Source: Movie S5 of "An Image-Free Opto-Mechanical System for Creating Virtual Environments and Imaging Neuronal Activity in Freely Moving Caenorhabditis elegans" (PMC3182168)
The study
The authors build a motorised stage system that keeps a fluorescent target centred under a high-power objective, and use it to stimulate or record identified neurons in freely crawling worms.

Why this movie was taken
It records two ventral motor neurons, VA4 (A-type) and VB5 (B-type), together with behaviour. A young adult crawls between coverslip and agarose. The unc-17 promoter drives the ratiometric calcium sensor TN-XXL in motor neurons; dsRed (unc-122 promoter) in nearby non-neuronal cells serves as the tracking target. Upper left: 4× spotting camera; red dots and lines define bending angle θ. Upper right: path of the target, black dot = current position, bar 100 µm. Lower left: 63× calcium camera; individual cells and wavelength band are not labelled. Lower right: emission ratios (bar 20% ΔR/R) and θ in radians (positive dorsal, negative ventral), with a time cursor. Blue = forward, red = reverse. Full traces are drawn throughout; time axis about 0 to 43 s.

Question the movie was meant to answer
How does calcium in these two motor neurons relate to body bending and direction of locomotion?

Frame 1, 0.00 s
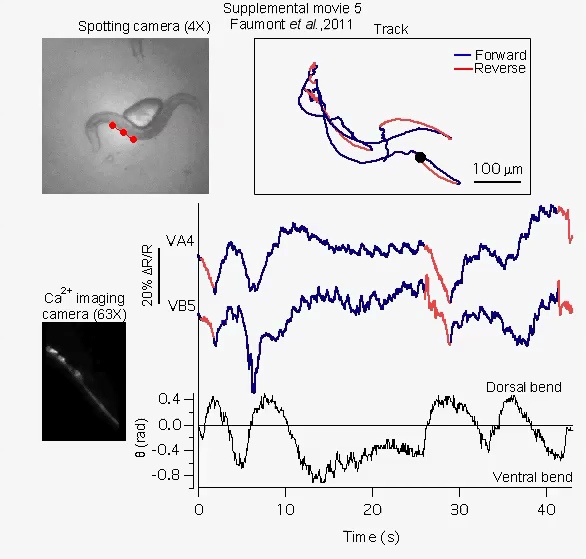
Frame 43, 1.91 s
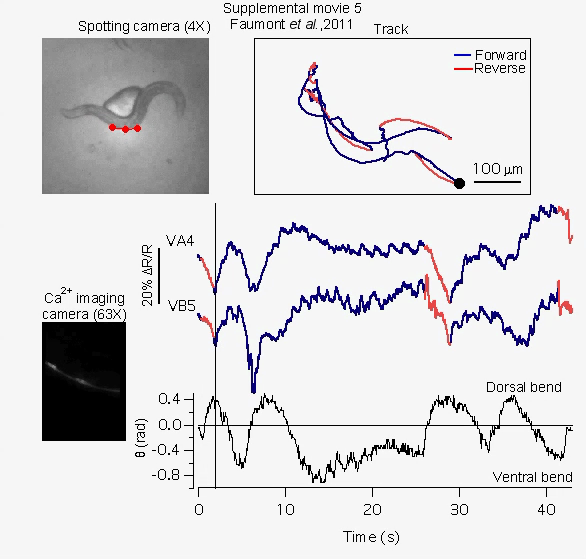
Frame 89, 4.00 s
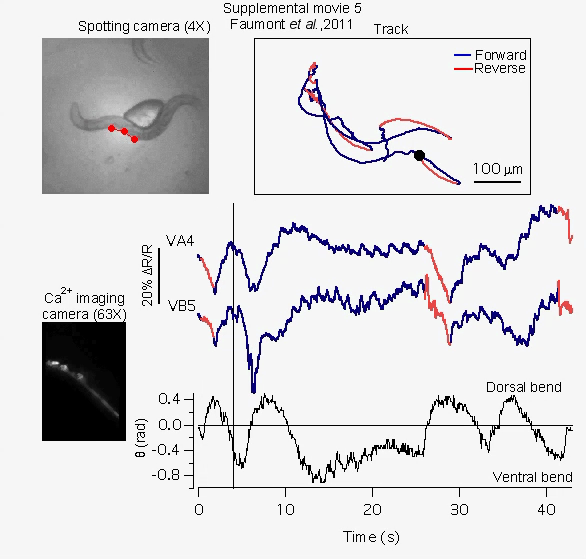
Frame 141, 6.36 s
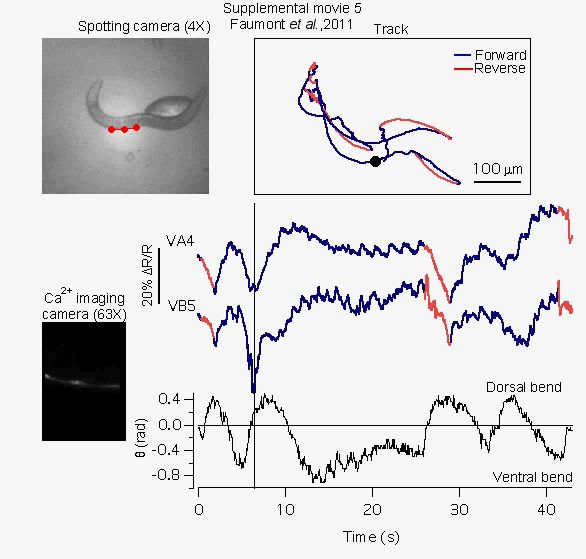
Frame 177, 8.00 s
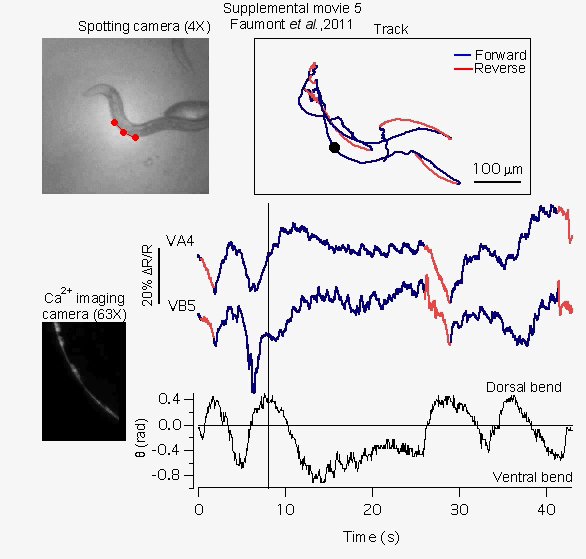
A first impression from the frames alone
VA4, an A-type neuron, loses calcium in every reversal and peaks in forward travel. Seen: VA4's ratio falls in the reversals at 0-2, 26-29 and 41.3-43 s. Its highest level comes near 39.5-41 s while the worm is scored forward. Established: A-type neurons are assigned mainly to backward crawling, and AVA coupling is reported to damp them when the worm is not reversing. Inference: bend phase, or an input active in forward travel, outweighs any reverse-on drive to this soma. Somatic calcium may also not reflect synaptic output. The challenge is limited because sustained reversals were sampled only with the segment dorsal, and the troughs overlap dim or blurred frames.

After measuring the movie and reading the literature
VA4 dips accompany dorsal bends and image dimming
In this one crawling worm, the calcium signal of VA4, a motor neuron assigned to backward crawling, falls in all three recorded reversals but also falls in forward crawling when the body bends dorsally; the paper already plots this, and the deepest dips coincide with dimming of the image, so how much is calcium is uncertain.

VA4 belongs to the A-type motor neurons, assigned to backward crawling. The first reader saw its ratio fall in every scored reversal and peak in forward travel, and inferred that bend phase, or an input active in forward travel, outweighs any reverse drive. This is one cell in one animal, and the decisive tests (long reversals with several ventral swings, and a calcium-insensitive sensor at equally large bends) cannot be run on this file.

The falls are there in 3 of 3 reversals, and the peak just before the last one is in forward travel. But the loss lasts to the end of the reversal in only 2 of 3. The movie stops during the third; the paper's figure continues, and VA4 regains most of its loss before that reversal ends (by eye). The third drop also coincides with a blurred image.

Reversal is not what the falls share. VA4 falls as far as in the first reversal, and faster, in forward travel at 4.6-6.2 s. It has a minimum in 4 of 4 dorsal bends in the movie, two in reverse and two in forward, although one is shallow and VA4 climbs through most of that bend. Direction alone explains about 1% of its level, bend angle 25%. VB5, of the opposite class, falls in the same first two reversals.

A further test weakened the bend account for VA4. Image brightness halves at the three deep troughs. VA4's rate of change follows the rate of change of brightness at r = 0.82, better than bend or direction. When dim frames are dropped, its correlation with bend falls from -0.51 to -0.11, while VB5's stays near -0.6. Dropping dim frames also removes dorsal ones, and bending may cause the dimming, so this does not prove an artefact. The GFP control and the opposite phases of DA4 and VC3 argue against a full one, but the plotted control worm bends much less and does not reverse. Most of an apparent direction effect goes when brightness is in the model.

So the seen part is a ratio that dips with dorsal bends in both directions and with image dimming. That it is calcium, and that proprioception drives it, is untested here. I put bend phase as main cause at 0.55, an optical effect at 0.35 and a direction input below 0.1.

The source paper plots this trace with reversals in red, reports VA4 in phase with ventral bends and A-type activity in forward travel in 9 of 9 animals, and proposes proprioceptive entrainment. Later work on other A-type and AS cells is related. The finding is not new.

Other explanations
(a) Optical or background-subtraction effect as main cause of VA4's deep troughs: about 0.35. For: image brightness falls to 0.53, 0.50 and 0.45 at 1.9, 6.4 and 29 s; rate correlation 0.82 with VA4, 0.63 with VB5; level correlation with VA4 0.64, still 0.48 after removing theta; blur at 42.5-43 s. Against: within bright frames (at least 0.8) brightness and VA4 are unrelated, r = 0.01; VA4 and VB5 part at 36.5 s (0 and -9.5); GFP control flat in 33 cells of 19 animals; DA4 and VC3 out of phase. The plotted GFP example bends only about 0.25 rad and shows no reversal, so it is a weak control here. Dimming could itself come from bending (stretch, focus), so (a) and bend phase overlap.
(b) Direction input opposite to VA4's class: about 0.05-0.1. For: a rate model with theta rises from R2 0.16 to 0.59 when direction is added, and stays at 0.54-0.59 with any one reversal left out; the trace resembles AVB. Against: with brightness in the model, direction adds only 0.67 to 0.70 and its coefficient shrinks from -6.5 to -2.5; with brightness and theta rate, 0.75 to 0.76. Three events.
(c) Exponential bleach correction of the ratio raising the late peak: cannot be tested.
(d) Wrong cell: cells are unlabelled in the movie; cannot tell.

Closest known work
PMC3182168 (opened) is nearest: same recording, same conclusion of bend-linked VA4 activity in forward travel. Left over and not in it: only the brightness coupling in this one recording (a caution, not biology) and the wording about falls in reverse.
PMC5780044 (opened at passages): A-type cells as oscillators for backward crawling, in phase with their own muscle; AVA gap junctions damp them at rest. Differs: DA9, VA10, VA11, DA7, and ablated animals.
PMC6173582 (opened at passages): AS neurons follow bends in both directions; cites higher A-type activity in backward travel (Haspel 2010, Kawano 2011, Qi 2013; these not opened). Different class.
PMC3970007 (opened at passages): AVA and touch neurons only.
PMC5364397 (abstract only): AVA to A-type gap junctions are antidromic.

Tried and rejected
Cord curvature as a better bend signal: r = -0.96 with theta, little gain. Direction added to the level model: no gain. Rate model with theta and direction: looked strong (R2 0.59) but theta's sign is positive and most of the direction term goes with brightness. Matched-bend comparison: dorsal, forward -3.2 and reverse -7.8; ventral, forward 4.6 and reverse 15.0, the latter 8 trace columns from one event, so it neither refutes nor supports. Circular-shift p near 0 is not trusted with so few cycles. My track of the position dot was lost from about 39 s to nearly the end, so the third reversal rests on the authors' scoring. A tracing error near 41.2 s was removed by median filter. Literature searches found no closer freely moving VA recording.

